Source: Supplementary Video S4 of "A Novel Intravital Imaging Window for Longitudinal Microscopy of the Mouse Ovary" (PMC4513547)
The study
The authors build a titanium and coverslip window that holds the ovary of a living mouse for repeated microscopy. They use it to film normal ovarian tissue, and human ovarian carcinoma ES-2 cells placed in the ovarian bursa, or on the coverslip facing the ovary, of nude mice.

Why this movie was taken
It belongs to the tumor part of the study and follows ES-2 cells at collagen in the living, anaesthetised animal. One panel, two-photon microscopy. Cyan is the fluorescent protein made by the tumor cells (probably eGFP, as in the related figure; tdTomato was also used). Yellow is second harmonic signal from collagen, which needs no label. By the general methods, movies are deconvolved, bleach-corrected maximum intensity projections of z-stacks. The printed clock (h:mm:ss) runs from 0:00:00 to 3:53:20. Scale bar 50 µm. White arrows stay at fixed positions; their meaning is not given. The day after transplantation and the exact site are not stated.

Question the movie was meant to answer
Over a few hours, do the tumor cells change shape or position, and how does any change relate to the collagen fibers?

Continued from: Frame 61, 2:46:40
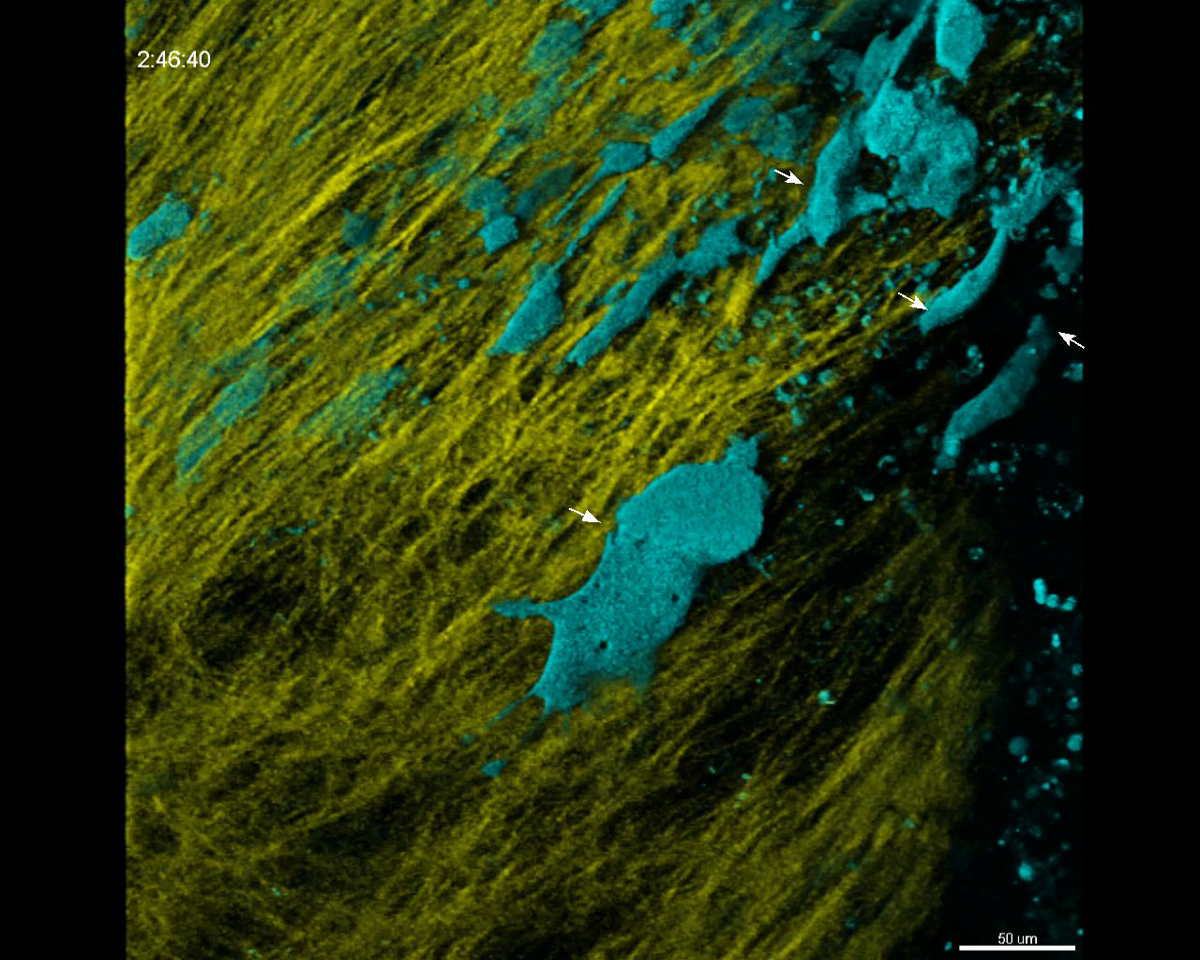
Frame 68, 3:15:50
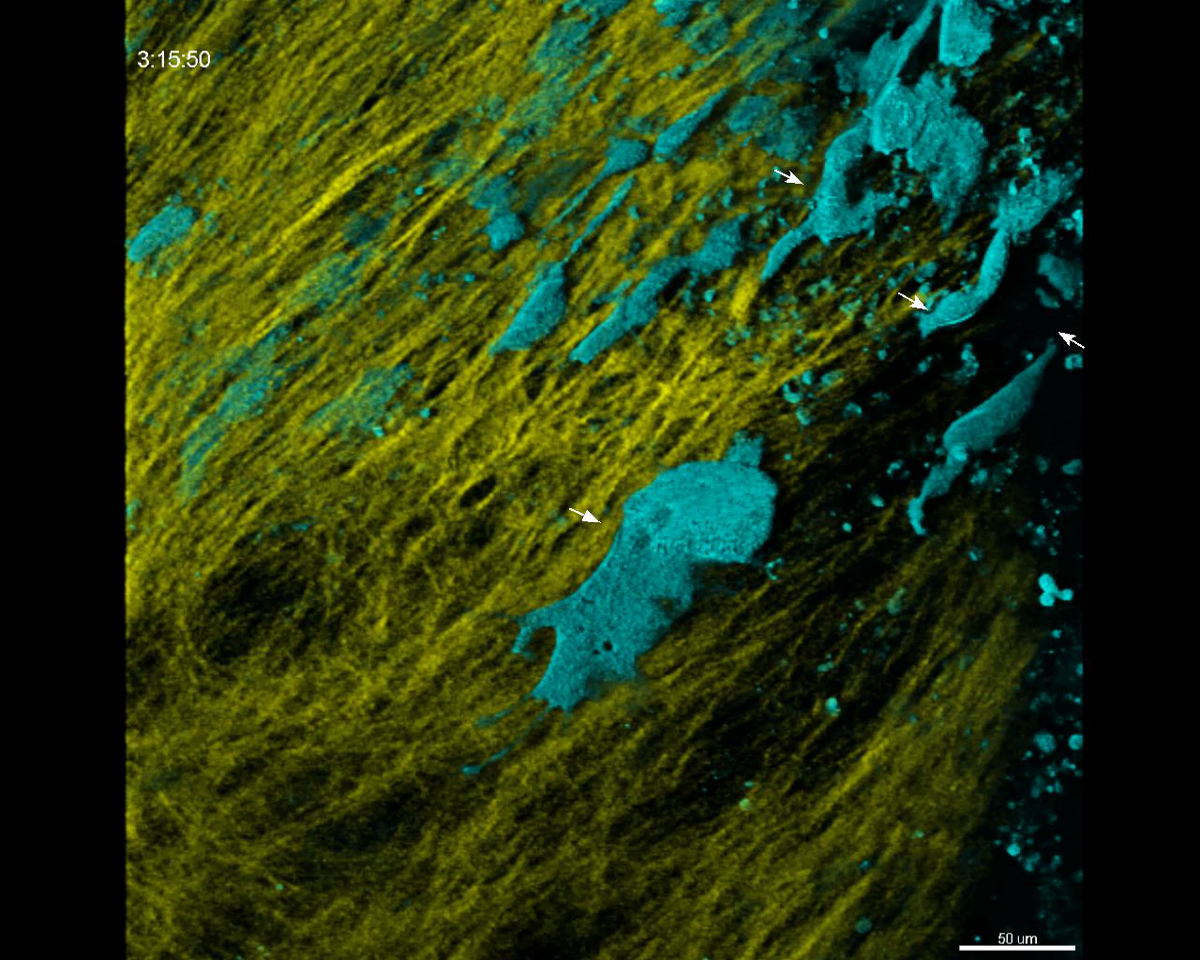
The arrowed cell beyond the margin is now making the movie's longest single-direction extension. Its leading tip advances about 30 µm, most of it between 2:55 and 3:07 at roughly 1.5 µm per minute, then slows. The apparent fragment I cautioned about becomes a continuous, thickening process, so the reach is real. The opposite end sharpens to a taper without advancing, so this is elongation ahead of body transport, probably actin-driven and still anchored behind. The tip nears sparse fibers, but contact is unproven.

The large body deepens a flank notch by 3:03, encloses it as a hole, then largely fills it by 3:15. Spreading lamellae could bridge a thin region, though overlapping cells remain possible. Its cross-fiber process shortens about 10 µm and hooks, while thin strands along the bundles replace the separate piece, making an unresolved thread more likely than a detached tip.

The former compacted cell narrows mid-body but keeps its apparent link. Its larger neighbours now look like overlapping cells, one rounded, one ragged. The aligned spindles change little.

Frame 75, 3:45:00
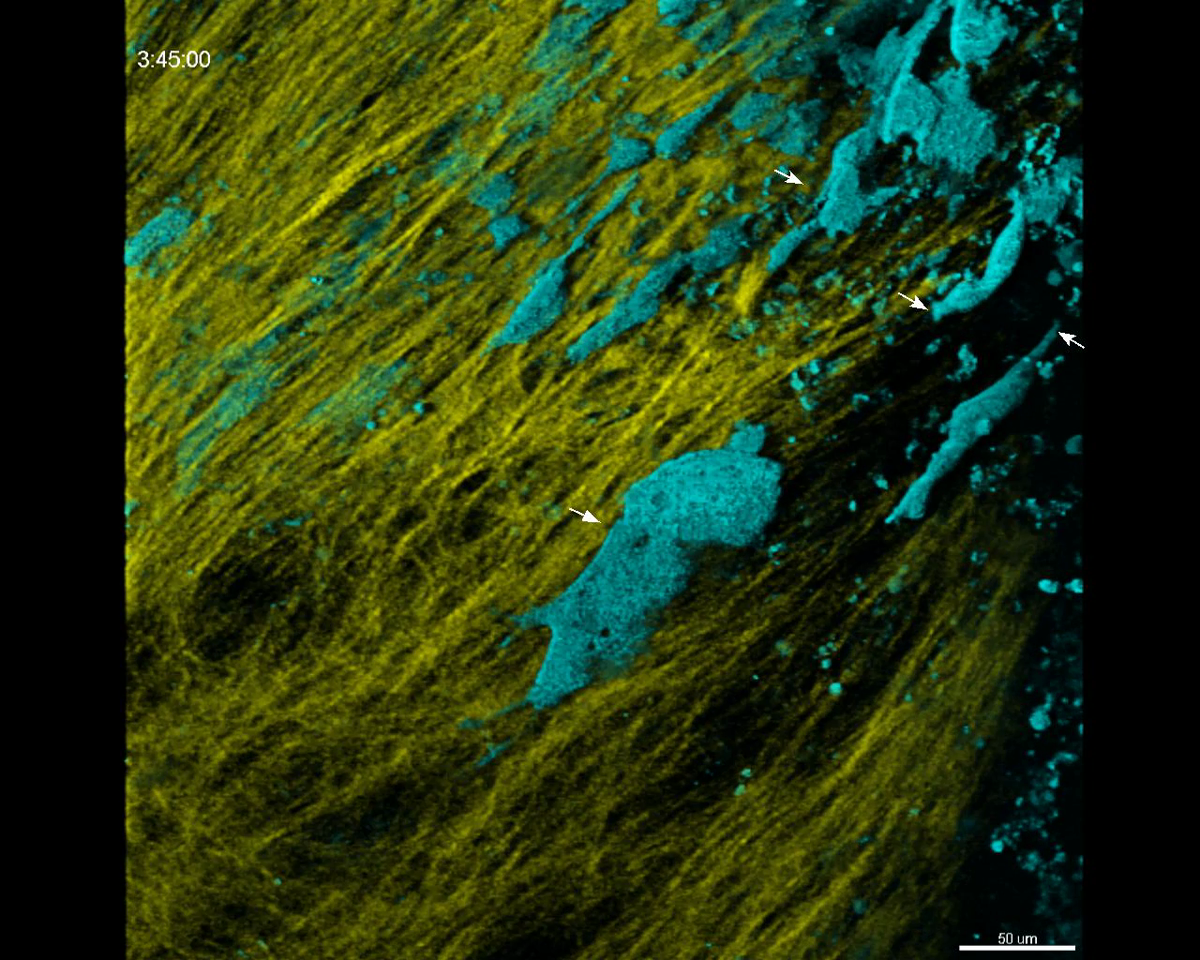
The arrowed cell beyond the margin is filling its new process rather than moving its rear. The tip, briefly forked around 3:24–3:28, resolves into one point and advances about 12 µm while the narrow, kinked process becomes a broad, straight taper. Its body slims and the opposite end stays stretched out, so cytoplasm has probably flowed forward under traction between two anchored ends. The cell, now about 110 µm long, lies roughly parallel to the nearby sparse fibers, but contact is still unproven.

The large body is simplifying. It puts out a slender finger at 3:20 that is soon gone, shortens its cross-fiber hook to a ragged side finger and smooths its notched flank, so most of it tapers along the bundles, trailing thin strands that follow the fibers. The side finger is never fully withdrawn; it sends out a small prong along the fibers after 3:36. Given the body's earlier reversals, this alignment may be temporary.

The former compacted cell draws in its broad foot to a point and thickens mid-body, keeping only a narrow apparent link above. The ragged neighbour withdraws its lower fringe, probably by contraction. The aligned spindles mostly shift with the tissue.

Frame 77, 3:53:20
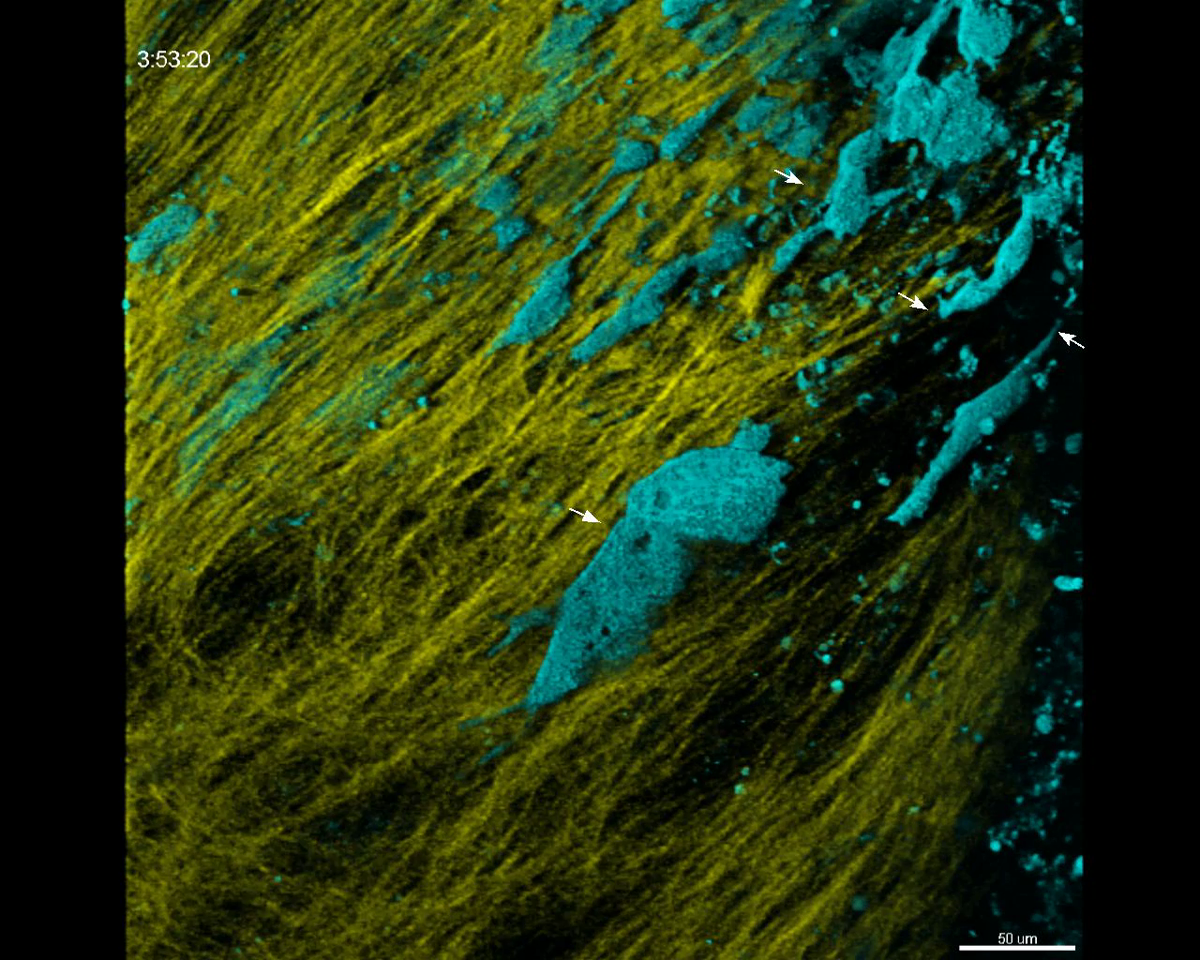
The tumor cells end the recording still remodelling their edges, with little further travel. Over these eight minutes the large body smooths the concave base of its side finger, so its flank now runs almost straight down to the taper, and the finger remains as a thin forked strand lying roughly along the bundles. Withdrawal of cytoplasm with the tip still gripped would explain this, though I cannot resolve where the strand joins the body.

The arrowed cell beyond the margin stops advancing. Its tip holds position and blunts while the process behind stays broad, and its opposite end remains stretched thin, so the rear has not released. The former compacted cell puts out a short, hooked spur beside its foot, probably fresh probing. The aligned spindles shift about 2–3 µm with the matrix.

Overall, protrusion and retraction far outpace whole-cell movement. Collagen orientation is often followed, especially by long processes, but cross-fiber probes show that it biases these cells rather than dictating their direction.

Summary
ES-2 cells at the collagen, which the movie's title card places in the ovarian extracellular matrix, reshape by extending, keeping and withdrawing protrusions, probably through actin assembly, adhesion and actomyosin contraction; none of these molecules is labelled. At least one cell also appears to divide: an oval in the fiber field furrows at 0:42–0:46, and its two halves lengthen along the bundles, part visibly by 2:05 and taper away from each other. In the first hour the large body turned its ragged side into fewer, longer processes, while a forked margin cell compacted and shifted outward. From about 1:40 that cell became a spindle along a collagen strand. Between about 2:13 and 2:42 a neighbour formed and lost an apparent bridge to another cell. By 2:25 the large body had withdrawn most long fingers, and by 3:53 it had narrowed into a taper along the bundles. The arrowed cell beyond the margin travelled against tissue drift, extended about 30 µm between 2:46 and 3:15, then filled that process and reached about 110 µm. Spindles already aligned in the fiber field changed modestly and mostly rode with the matrix, which shifted roughly 20–45 µm overall, most in the dense fiber field and least near the collagen-poor margin. Position must therefore be judged against the fibers.

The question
The movie answers this partly. Shape change is clear: compare the large body at 0:00:00, 0:58:20 and 3:53:20. Position change independent of drift is limited to a few cells. The arrowed cell beyond the margin is the best case (0:58:20 to 3:53:20), and the compacted margin cell shifted mainly in the first hour; the daughters moved apart by spreading after division, not by ordinary migration. Long processes and final shapes often follow the collagen (2:25:50, 3:53:20), and the division axis lay within about 10° of the local fibers, but cross-fiber fingers and bridges show that alignment is not obligatory. The movie cannot prove that fibers cause the alignment, because projections do not establish contact, nothing was perturbed and few cells moved.

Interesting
1. A tumor cell seems to divide within the fiber field during imaging. Two stacked cells sliding apart is possible, but the smooth single outline, equal mid-cell furrow and later separation at the same place make division much likelier. In other tumor cells in collagen gels, elongated division along the cell's long axis is common (PMC4872764). A chromatin label would settle it. A second oval turns ragged at about 1:36, with small labelled bodies around it, and later dims; I cannot tell blebbing or death from loss of focus.

2. The large body may be more than one cell. At 3:53:20 a brighter upper lobe seems to overlap a dimmer lower part, while earlier it looked continuous. It could be overlapping cells, a fused cell or one giant cell; I am unsure. Nuclear and membrane labels, with the original z-stacks, would decide.

3. The cell making the longest advance begins where collagen signal is absent or sparse. It may crawl on mesothelium, another matrix or the coverslip. I am confident of the movement, not of the substrate. Laminin, fibronectin and mesothelial labelling, reflectance imaging of the glass and integrin blockade could test this.

4. Small tumor-labelled particles become more numerous among the margin fibers, modestly (by about a third to a half for the brighter ones), and roughly double beyond the margin, and some margin cells look granular late on (3:15:50, 3:53:20). This could mean shedding, death, phototoxicity or uptake by macrophages. The signal also becomes grainier over time, so bleach correction, drift and changing depth could exaggerate the rise. Death and macrophage reporters, plus a less-illuminated control, would help.

